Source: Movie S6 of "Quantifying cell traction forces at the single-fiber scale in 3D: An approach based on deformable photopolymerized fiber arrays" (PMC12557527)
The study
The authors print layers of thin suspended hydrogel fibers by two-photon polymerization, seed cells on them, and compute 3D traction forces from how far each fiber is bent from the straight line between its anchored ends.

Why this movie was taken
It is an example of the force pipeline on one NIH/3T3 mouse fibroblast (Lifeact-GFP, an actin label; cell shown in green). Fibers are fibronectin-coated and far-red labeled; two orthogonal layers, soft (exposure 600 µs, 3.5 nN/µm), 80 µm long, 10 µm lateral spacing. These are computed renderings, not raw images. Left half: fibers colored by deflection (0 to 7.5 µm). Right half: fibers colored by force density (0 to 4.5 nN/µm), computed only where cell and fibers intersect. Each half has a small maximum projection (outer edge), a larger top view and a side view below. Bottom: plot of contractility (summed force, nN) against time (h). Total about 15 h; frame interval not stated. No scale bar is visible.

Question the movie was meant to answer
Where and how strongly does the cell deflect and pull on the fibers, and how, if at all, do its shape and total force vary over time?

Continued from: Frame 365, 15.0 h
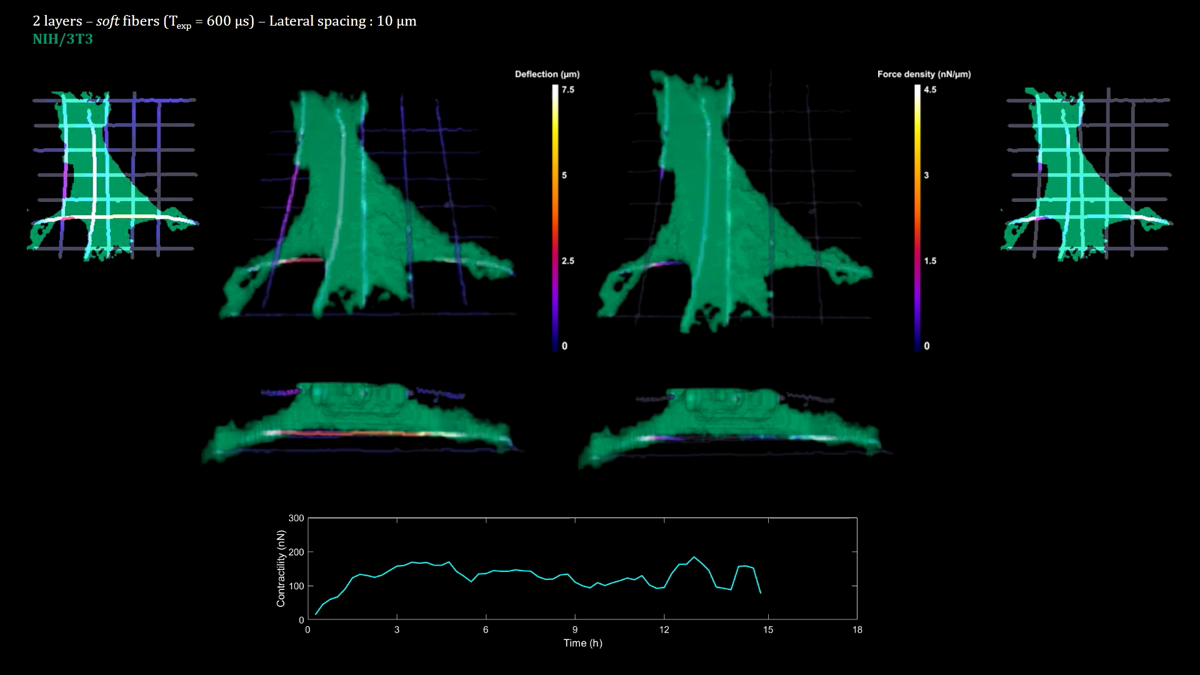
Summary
This fibroblast probably grips fibronectin-coated fibers through integrins and pulls them with actomyosin, while actin-driven protrusion uses the fibers as tracks. The movie shows shape, fiber bending and computed force, not these molecules directly. Contractility rose from about 15 nN to 130 nN by 1.8 h as the cell spread over both layers, and reached about 170 nN by 3.5 h. The cell then polarized along the upper fibers and lost its opposing arm at 5.0 h. It regained that arm by 5.3 h, but contractility bottomed near 110 nN around 5.5 h. From 6 to 9 h it exchanged anchors, then withdrew its long tail, and contractility fell to about 95 nN by 9.3 h. After repeated extension and retraction, it formed a column along the upper fibers by 12.5 h and peaked near 185 nN at 12.9 h. Measured contractility then dropped to about 90 nN, partly because one gripped fiber was no longer mapped. It read about 155 nN from 14.3 h, probably inflated by one tracking error, and ended near 80 nN at 15.0 h with the cell still well spread.

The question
The movie answers partly. Where the cell does not hide it, pulling is strongest near edges and tips, where opposing fibers bend inward by about 4 to 6 µm and local force density often reaches 3 to 4 nN/µm (4.9, 5.8, 9.8 h). It also bows lower fibers toward the upper layer (2.8, 10.5 h). Shape cycles among triangle, band and column, while contractility mostly stays between 90 and 170 nN after 1.5 h. The two are loosely coupled: after 1.5 h projected area and contractility are essentially uncorrelated, though losing major anchors often lowers force (5.0, 7.7 h). Suspect tracking (9.3, 11.2, 14.5 h), hidden contacts, changing fiber coverage and parts of the cell beyond the imaged field (clearest from 11.5 to 13.5 h) make totals approximate. The curve also appears smoothed over about three time points, so sharp changes are blurred. One cell cannot establish a general rule.

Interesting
1. The cell regrew withdrawn arms very fast, by 5.3 h and again at 9.3 h, when it covered roughly 35 µm in about 15 min. The fluorescence movie of the same cell shows both paths empty of actin one step earlier, so confidence in the loss and regrowth is high. Whether adhesive tracks, actin-free membrane tethers or the fiber alone guide regrowth is a low-confidence guess. Faster imaging with a membrane dye, plus laser cutting of any tether, would test this.

2. Plotted contractility fell before the tail visibly collapsed near 9 h, from about 135 to 110 nN, as load on the fifth upper fiber eased and the tail's own fiber stayed bent. Anchors opposite the tail might weaken first. Confidence is low, because smoothing of the curve could produce the early fall. Unsmoothed force with paxillin and myosin light chain, over many retractions, would test this.

3. The cell released the outermost upper fiber with a force loss at 7.7 h, but without one at 10.5 h, when new base anchors had formed first. The order of anchor exchange might decide whether tension survives. Confidence is moderate for the contrast and low for the cause. Laser-cutting single fibers before or after new contacts form would test it.

